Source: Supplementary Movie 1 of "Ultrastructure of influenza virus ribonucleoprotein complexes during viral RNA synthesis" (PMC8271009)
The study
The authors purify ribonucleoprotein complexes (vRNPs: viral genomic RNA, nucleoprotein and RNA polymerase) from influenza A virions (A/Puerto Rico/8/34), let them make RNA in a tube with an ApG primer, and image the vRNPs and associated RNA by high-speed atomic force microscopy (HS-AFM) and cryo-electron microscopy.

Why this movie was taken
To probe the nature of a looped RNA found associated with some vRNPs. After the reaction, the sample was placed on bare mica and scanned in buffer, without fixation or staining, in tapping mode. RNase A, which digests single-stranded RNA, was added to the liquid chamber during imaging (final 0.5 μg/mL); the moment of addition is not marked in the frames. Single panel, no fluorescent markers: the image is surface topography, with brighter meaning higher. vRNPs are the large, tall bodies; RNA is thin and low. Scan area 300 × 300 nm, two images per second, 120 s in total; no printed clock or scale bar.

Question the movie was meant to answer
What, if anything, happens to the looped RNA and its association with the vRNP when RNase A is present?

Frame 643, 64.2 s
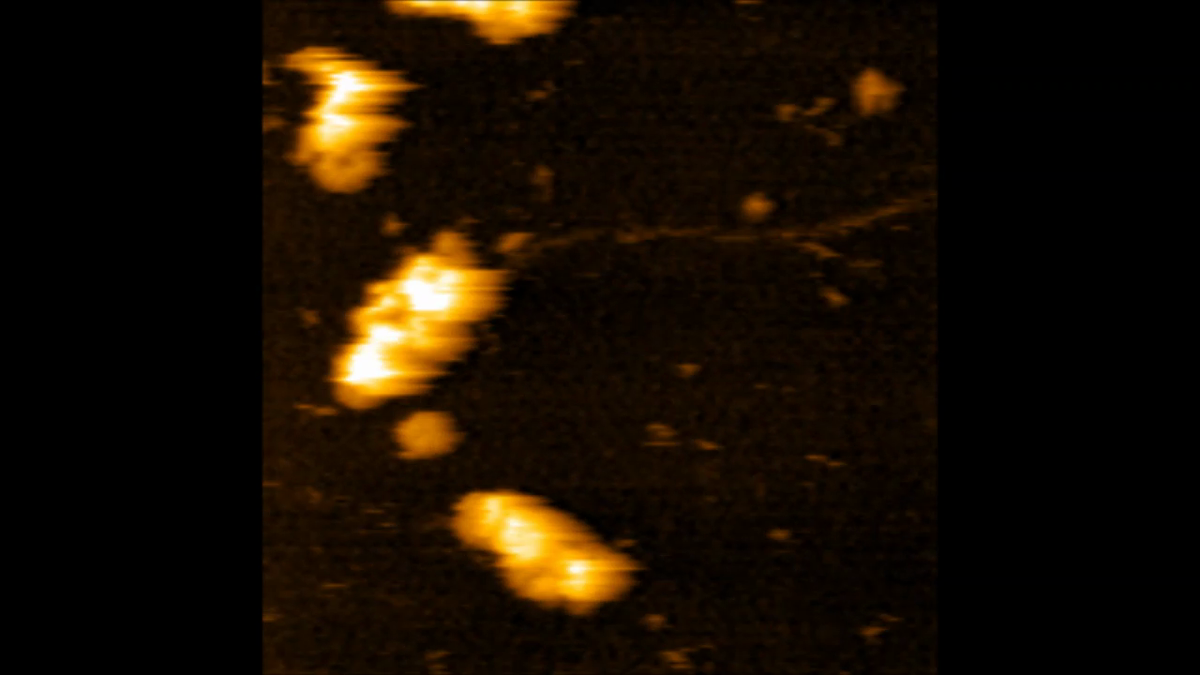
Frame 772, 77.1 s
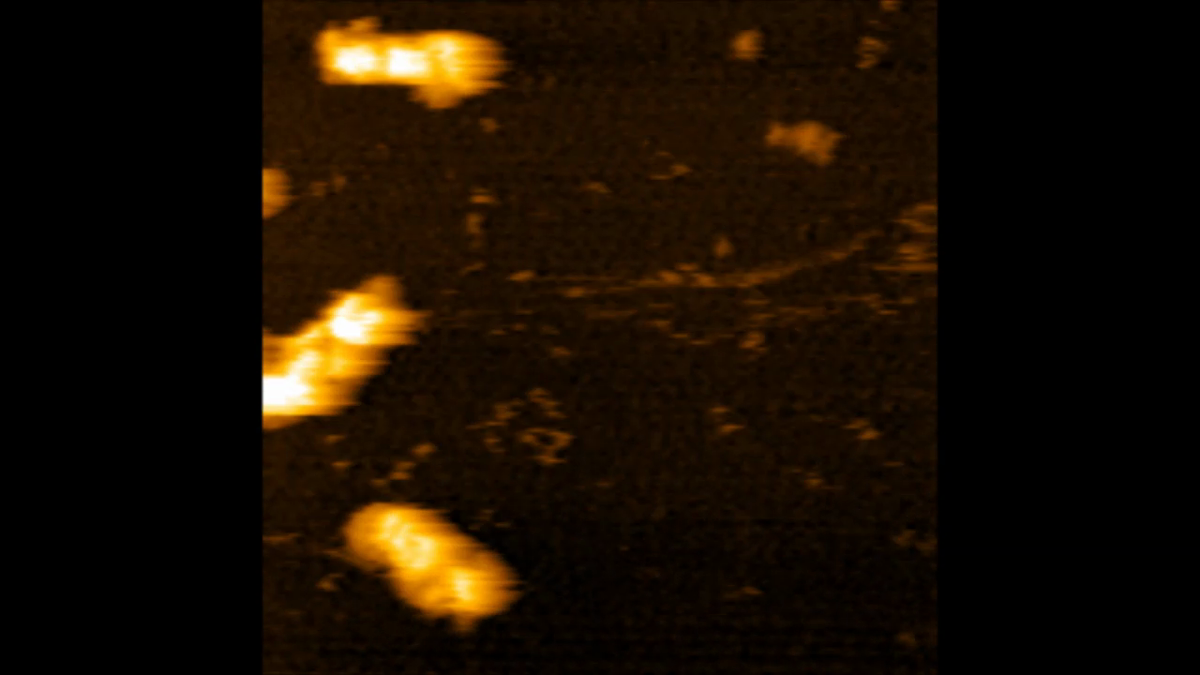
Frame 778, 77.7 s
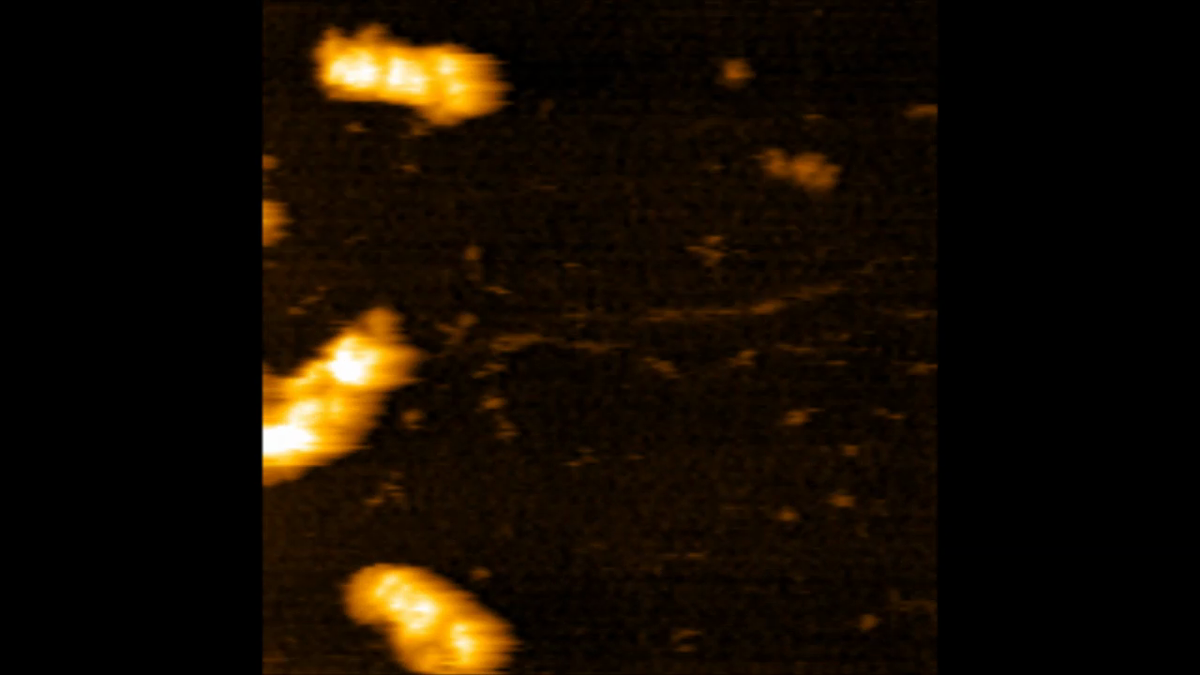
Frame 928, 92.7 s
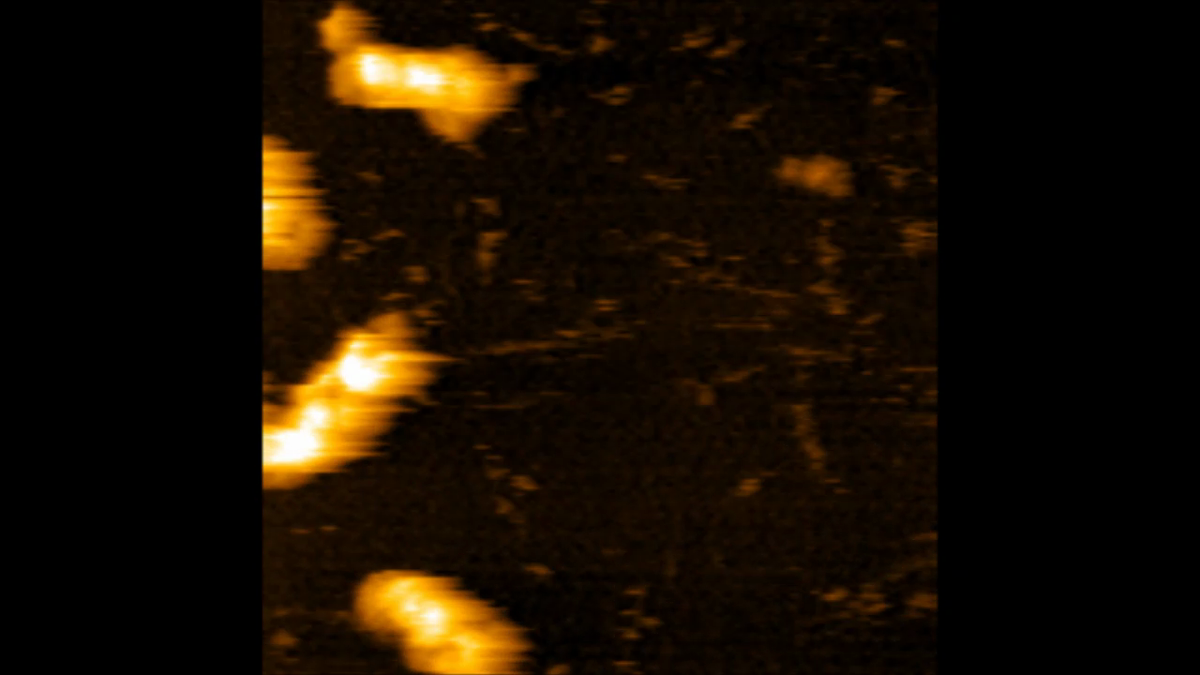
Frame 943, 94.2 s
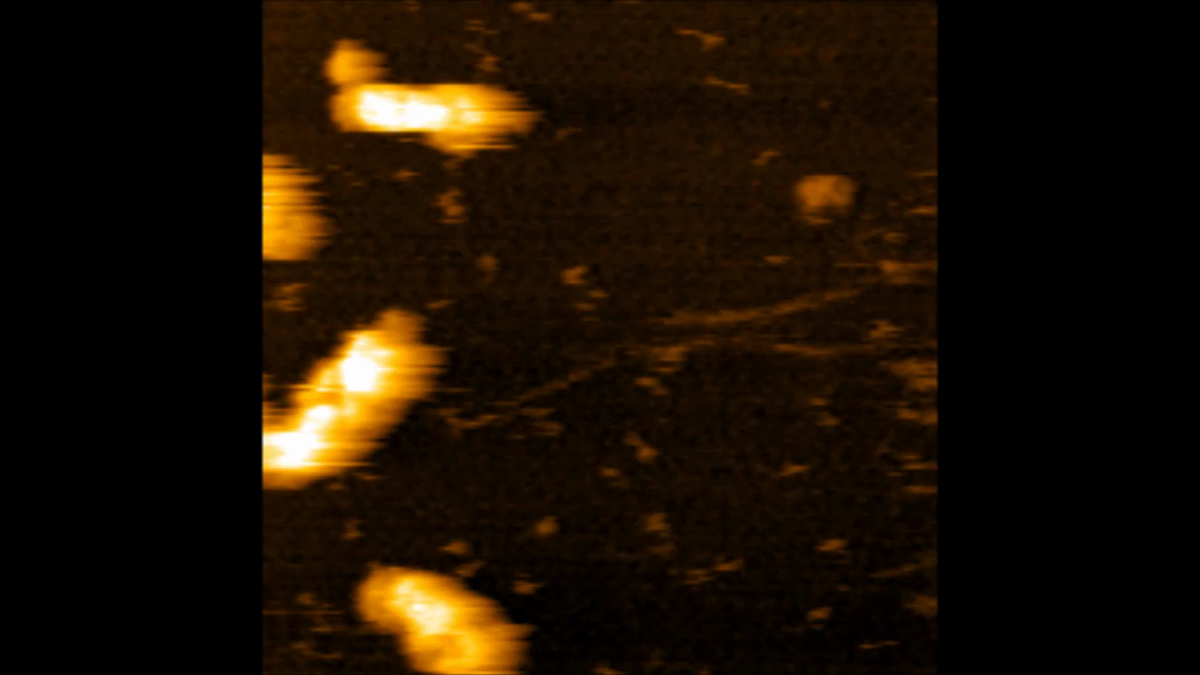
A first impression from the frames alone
A side arm or fork recurs at a similar distance along the RNA, suggesting a fixed branch. Seen: forks or side arms appear near the far part of the strand at 64.2–65.1, 92.5, 116.5 and 119.1 s. My rough reading of the contact sheets puts each about 135–150 nm from the rod, despite drift and repeated loss of the strand between scans. The notes mostly treat these as chance crossings. Inference: random crossings should wander, so a recurring site could be a real Y junction, such as duplex ending in two unpaired arms, a hairpin branch, or a second RNA paired there. Counter-evidence: the fork at 94.2 s looks closer to the rod, and the strands move independently at 84–111 s.

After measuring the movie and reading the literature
Recurring RNA fork: fixed branch not supported
Forks do recur on a long viral RNA, but in 18 hand-picked cases they lie anywhere from 50 to 173 nm along it, and in 7 scans the two strands could be followed well apart, so passing contact between RNA strands on the surface fits better than a fixed branch, although a tight group of six late forks speaks the other way.

Forks recur on the long RNA held by the central vRNP. The question is whether they mark one fixed branch. The evidence leans against it but is not one-sided.

What speaks for a fixed site comes first. The six forks between 114 and 119 s lie at 140 ± 9 nm from the rod, tighter than almost all random draws of six from my 18 picks. Eleven of 18 lie between 120 and 155 nm. These picks were made by eye, unblinded, and neighbouring scans are not independent. The reader's measurements were fair for the frames chosen.

What speaks against it is the rest of the movie. I reduced the file to 241 distinct scans and corrected drift on surface landmarks. The 18 forks range from 50 to 173 nm. In frame 1057 a fork lies at 144 nm; 0.9 s later, in frame 1066, it lies at 83 nm. In the seven scans I chose for tracing, an upper segment on a constant curved path and a rod-held strand were 14-86 nm apart at their closest visible points. In 10 of 10 scans with the downward arm in the window, a dark gap lies between it and the upper strand, and the arm is not lower than the stem. The strongest arm appearances mostly sit at two places on the mica.

I therefore prefer contact between neighbouring RNA segments on the surface, at about 65%. Two tests did not help. An automated count of separate strands found more objects in its control area (69 of 80 scans) than in the test area (54 of 80), so it gives no support. The automated arm search recovered 92% of synthetic arms but is limited by debris. Nor did I find a thicker or taller shared segment, so two strands lying together has not been shown.

The decisive test cannot be run here. The rod hardly moves on the mica, so a site pinned on the surface and a site fixed on the RNA look alike. The strand also leaves the field before 61 s, so separate molecules and limbs of one folded molecule cannot be told apart. Cause, duplex identity and any effect of RNase A are untested. Only one movie shows a released strand; Movie 2 shows loop limbs making changing forks.

The paper reports one end detaching and the loop straightening (Fig. 4a). Its figures of looped RNA and its model show plain loops. The nearest other paper opened, PMC12548412, shows no branch in the passages read.

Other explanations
1. One molecule folded back, or two limbs joined out of view (about 20%). For: rod-held strand curls back up in f1072; loop limbs meet and part in Movie 2. Against: no hairpin turn was continuously traced. It also predicts shifting forks, so it is not excluded. 
2. Fixed Y junction or paired second RNA (about 10%). For: the late six at 140 ± 9 nm and equal stem height. Against: range 50-173 nm, visible separation in 7 chosen scans, gap below the upper strand in 10 of 10, arm not lower than the stem. Each point can be softened by RNA leaving the surface during a 0.5 s scan. 
3. Debris and line-skipping only (about 5%). For: 236 null arms, and control area richer than the test area. Against: the second strand and the arm survive averaging over 12-20 scans.

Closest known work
PMC8271009 (source; opened, passages read by keyword): same movie; reports one end of the looped RNA detaching and straightening, no fork. PMC12548412 (opened, passages read by keyword): same group; looped dsRNA with vRNPs from infected cells, RNase III digestion and NS1 coating by HS-AFM; no branch in those passages. No paper on nucleic acid crossing on mica was opened; titles seen in search are leads only. What is left as new: only the note that more than one RNA segment is visible around the released strand in this one movie.

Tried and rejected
Automated two-strand count: control (69/80) exceeded test (54/80); discarded. Automated arm histogram: debris- and end-limited, weak. Height on a fixed path: off the strand in early and proximal segments; replaced by traced paths. Height and width doubling: none seen, so co-running strands were not demonstrated. Assigning which strand was the original loop: impossible, it leaves the field at 30-61 s. f1171 (mid-scan jump) and f1138, f1153, f1186 excluded. f1147 dropped from the arm-gap count because its arm lay outside the window.

